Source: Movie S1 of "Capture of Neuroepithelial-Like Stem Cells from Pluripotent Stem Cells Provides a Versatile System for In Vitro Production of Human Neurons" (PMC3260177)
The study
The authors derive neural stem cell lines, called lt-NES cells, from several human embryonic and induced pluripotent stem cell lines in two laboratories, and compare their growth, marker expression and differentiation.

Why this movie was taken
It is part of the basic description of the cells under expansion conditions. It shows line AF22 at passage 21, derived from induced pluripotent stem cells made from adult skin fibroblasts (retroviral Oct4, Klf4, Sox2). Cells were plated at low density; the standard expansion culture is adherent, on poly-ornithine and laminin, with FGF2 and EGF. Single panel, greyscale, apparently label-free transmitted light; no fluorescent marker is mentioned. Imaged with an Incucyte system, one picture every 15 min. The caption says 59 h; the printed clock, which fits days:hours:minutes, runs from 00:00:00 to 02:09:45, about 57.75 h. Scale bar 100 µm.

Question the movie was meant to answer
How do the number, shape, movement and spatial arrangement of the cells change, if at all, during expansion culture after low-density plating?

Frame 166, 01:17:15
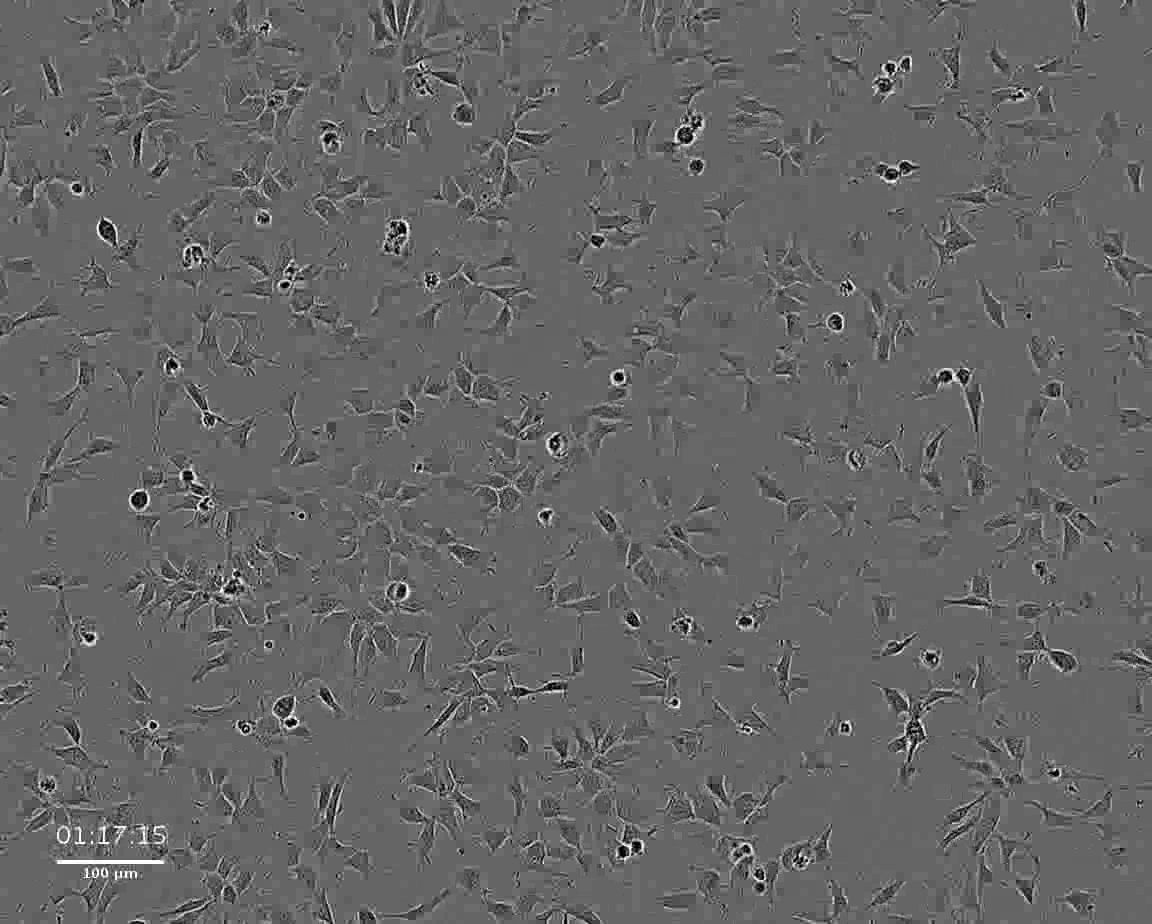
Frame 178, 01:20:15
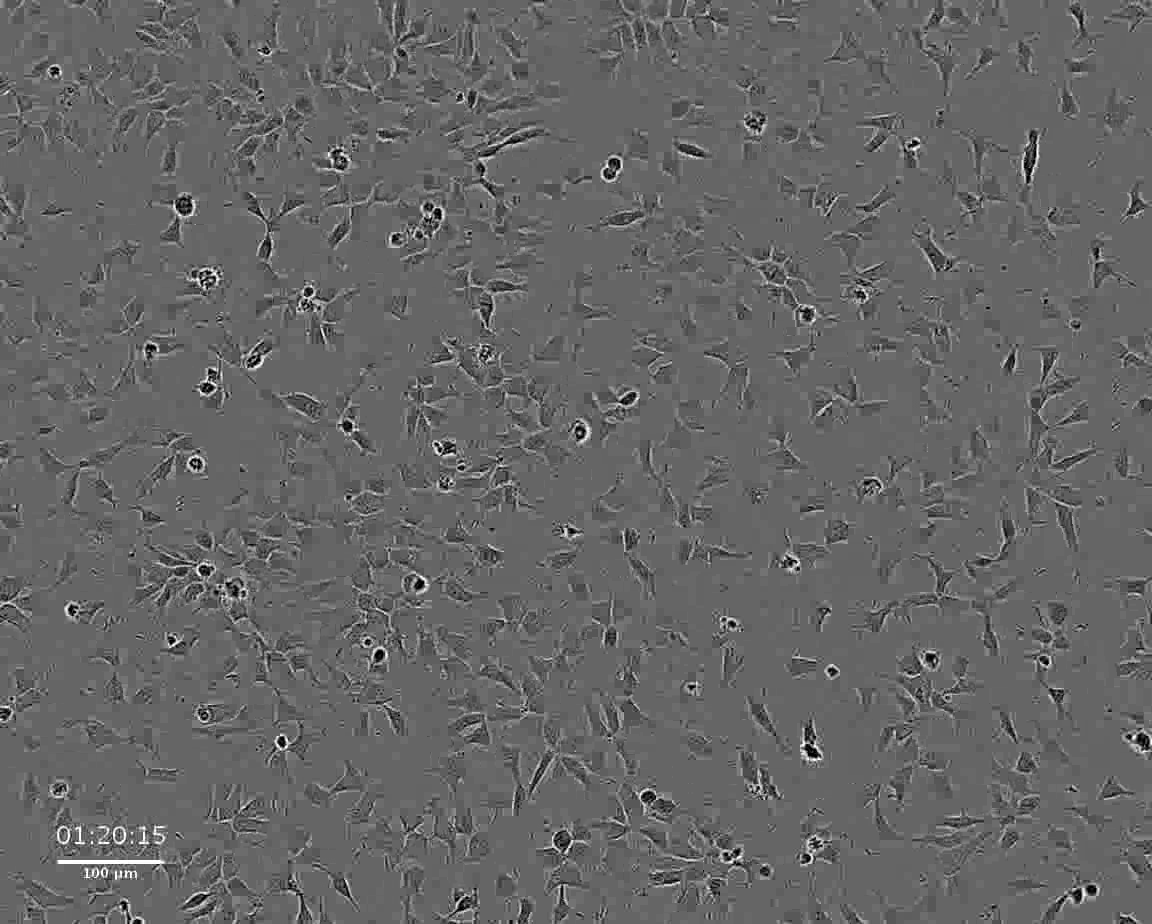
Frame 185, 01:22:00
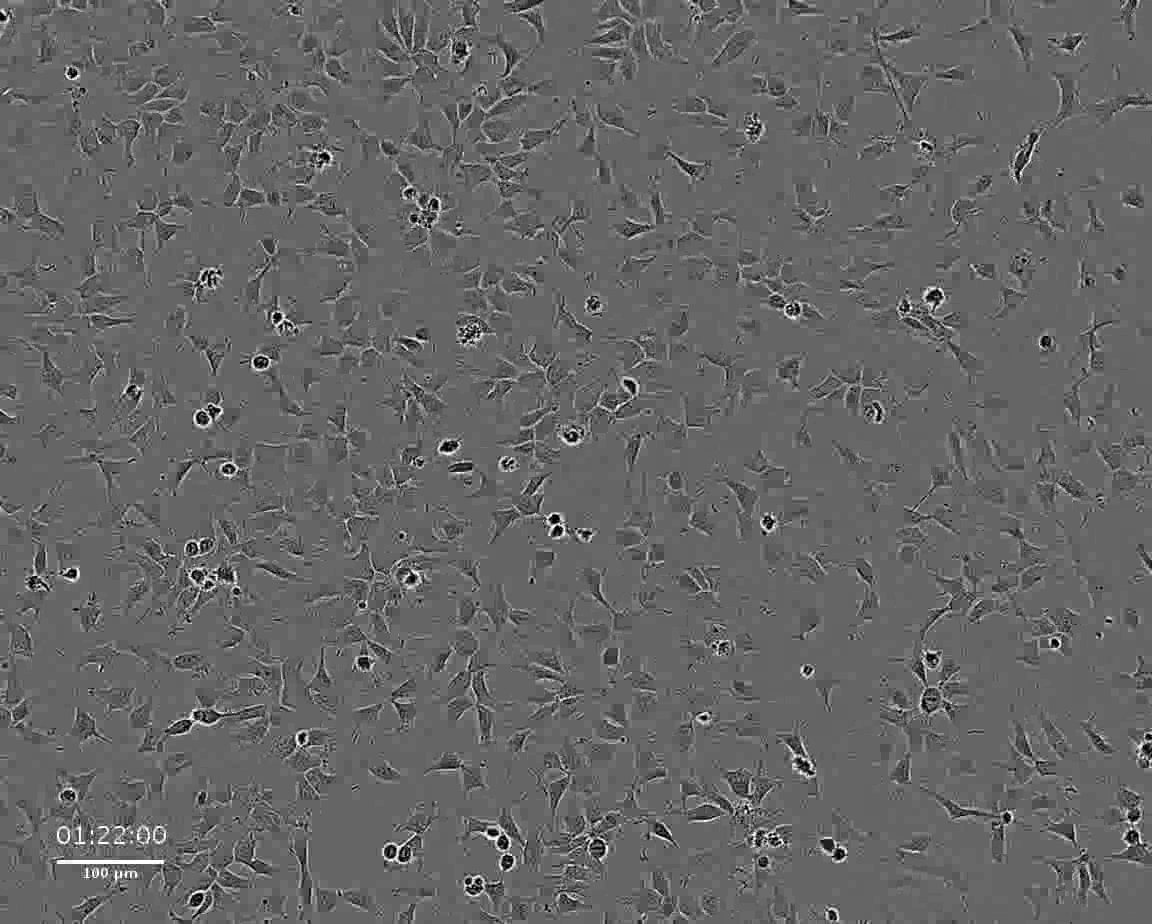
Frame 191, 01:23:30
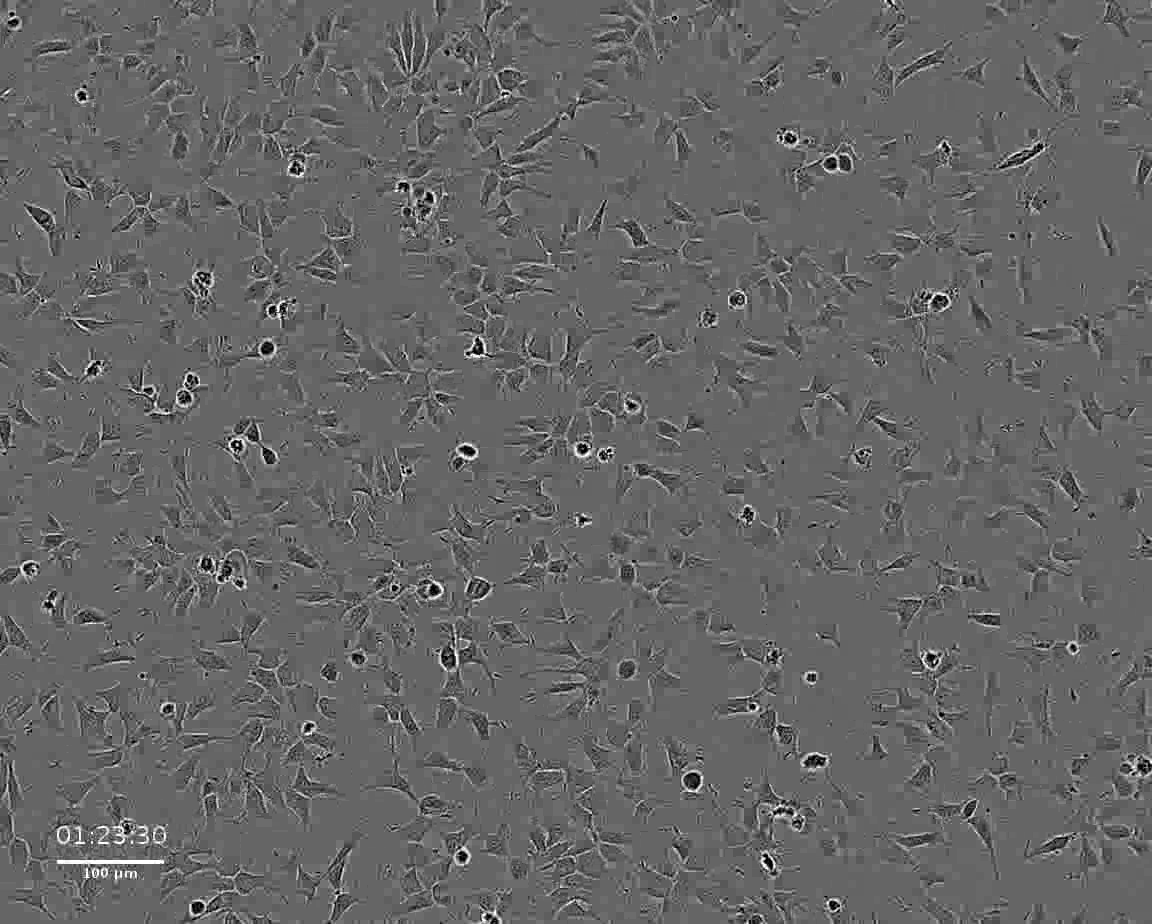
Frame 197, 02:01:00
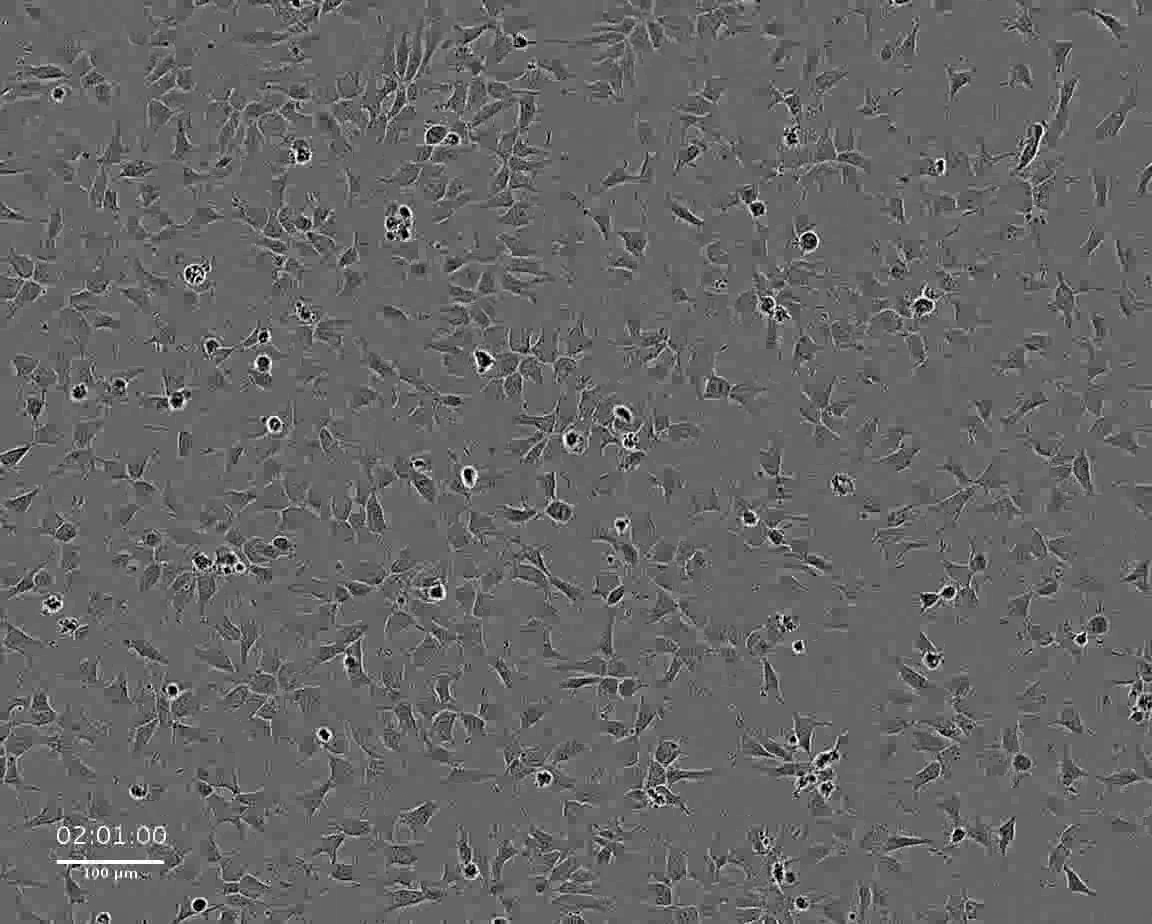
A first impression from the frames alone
Later cells also line up along a seam, as palisades, instead of meeting only at a point. Frames: early groups are point-centred stars. At frame 152 a file of short cells, roughly 100 µm or more long, lies stacked across a common line left of the field centre. From about frame 172, parallel elongated cells taper toward a shared edge near the top of the field, and similar rows recur there until late. The notes mention single fans and one late row, but not this possible change of geometry. Knowledge: neuroepithelium can gather its apical junctions along a line as well as around a point. Inference: as density rises, tip adhesion may extend from cell to cell and turn point hubs into seams. Crowding and nematic alignment are alternatives. Compression blocks may exaggerate straight rows in frame 152, so the upper-edge row, also visible in the sharper frame 205, is the stronger case.

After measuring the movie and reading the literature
Neural stem cells form brief side-by-side rows
In one movie, four short rows of side-by-side human neural stem cells were followed, one of them already at about 3 hours, and two of the four later looked star- or fan-shaped; a late switch from point to line contacts, or a junction along the rows, was not shown.

The rows are there, but whether they are junctional seams could not be tested: the movie has no junction marker, is heavily compressed, and my splay measure failed on four of six obvious fans. What follows on line versus point is therefore by eye.

These neural stem cells mostly gather as stars, tips inward. I followed four rows, chosen by eye. Left of centre, a star and a smaller group lie apart at frames 145-149, form one file of about four or five short cells at 151-153, and are two adjoining radial groups by 157. Near the top edge, cells hang from a horizontal contour at 171-183 and look like a fan by 191. In both, local parallel order falls as the row is lost, though splay does not show the second change. A comb at upper left lasts about 3.5 h and tilts, which fixed compression blocks would not do; it then disorders without a clear fan. The fourth, a column with a shared contour, is already present at about 3 h, at low density. So two of four rows became radial, one of four joined two groups, and one of four was early. A fifth candidate, the upper-centre group, is a fan.

The proposed late change from points to seams is not supported. Side-by-side order rises with occupancy at 30-45 px, from 0.029 to 0.070, but not at 45-60 px, as ordinary crowding would give. A row detector, which also accepts fans and pairs and misses one of four row frames, rises per occupied area clearly at one threshold and weakly at others.

The best reading, at about 45%, is that rows are short-lived variants or intermediates of rosettes. Crowding (about 30%) and one-sided fans (about 20%) remain open, and sister cells after a division were not tracked. An apical junction along the contour is inference. Fig 1A shows ZO-1 at rosette centres, as puncta and short chains in line PKa, which makes a short linear contact plausible without testing these rows.

The source passages I read report continuous self-organization into rosettes and luminal ZO-1, not rows. The nearest paper opened shows apical domains of human neural progenitors breaking into foci and rosettes splitting (PMC7593581). What is left as new is small: rows among sparse cells, one linking two groups. A live ZO-1 or N-cadherin reporter in uncompressed images would decide whether signal runs along a row and gathers to a point as it becomes a fan.

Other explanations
1. Crowding: elongated cells packing side by side over short range. For: order at 30-45 px rises with occupancy while axial order falls; no rise at 45-60 px fits it. Against: an early row at low density. About 30% as main cause. 2. One-sided fans seen as rows. For: the upper-centre case is a fan; comb and top row are splayed in several frames and the fit cannot separate the classes. Against: the file at 152 and the comb at 205-207 look parallel by eye. About 20%. 3. Compression artefact. For: strong blocking. Against: persistence over many frames, tilt of the comb, the early example. Under 5% as sole cause, but it exaggerates straightness. 4. Sister cells staying side by side after division: a round, mitotic-looking cell precedes the file (frame 150). Not tracked, so untested; may account for part of a row.

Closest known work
Nearest opened: PMC7593581 (passages), live imaging of human neural progenitor rosettes: an apical surface breaks into several foci, and established radial domains undergo fission into secondary rosettes. Same: rosette geometry is dynamic and one domain can become several. Differs: cut epithelial colonies with labelled apical domains. What is left as new: four unlabelled rows among sparsely plated cells, one joining two groups. PMC3260177 (source, passages): same cells, rosettes and ZO-1 centres; no rows in passages read. PMC6205811 (passages): tissue shape controls number of polarization foci; rosettes of indiscriminate shapes in organoids; micropatterned or 3D tissue. PMC4608579 (passages): nuclear dynamics in formed rosettes. PMC10448396 (passages): review; polarization points become lumens. Abstracts only: PMC3534089 (continuous neuroepithelium breaking into small rosettes, mouse 3D), PMC10247533 (mouse node rosettes expand and coalesce), PMC11459176 (local nematic order in modelled monolayers).

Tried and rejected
Splay fit to separate rows from fans: failed on four of six known fans, and rows overlap fans. Comb detector as a row count: not specific, missed one of four row frames; used only as a rough trend. 'Later only': rejected by the early column. Upper-centre group as a palisade: rejected, a fan. Pure compression artefact: rejected for the persistent, tilting comb. Growing long seams: no rise at 45-60 px. Not run: cell tracking, blind scoring of rows by a second reader, junction staining.

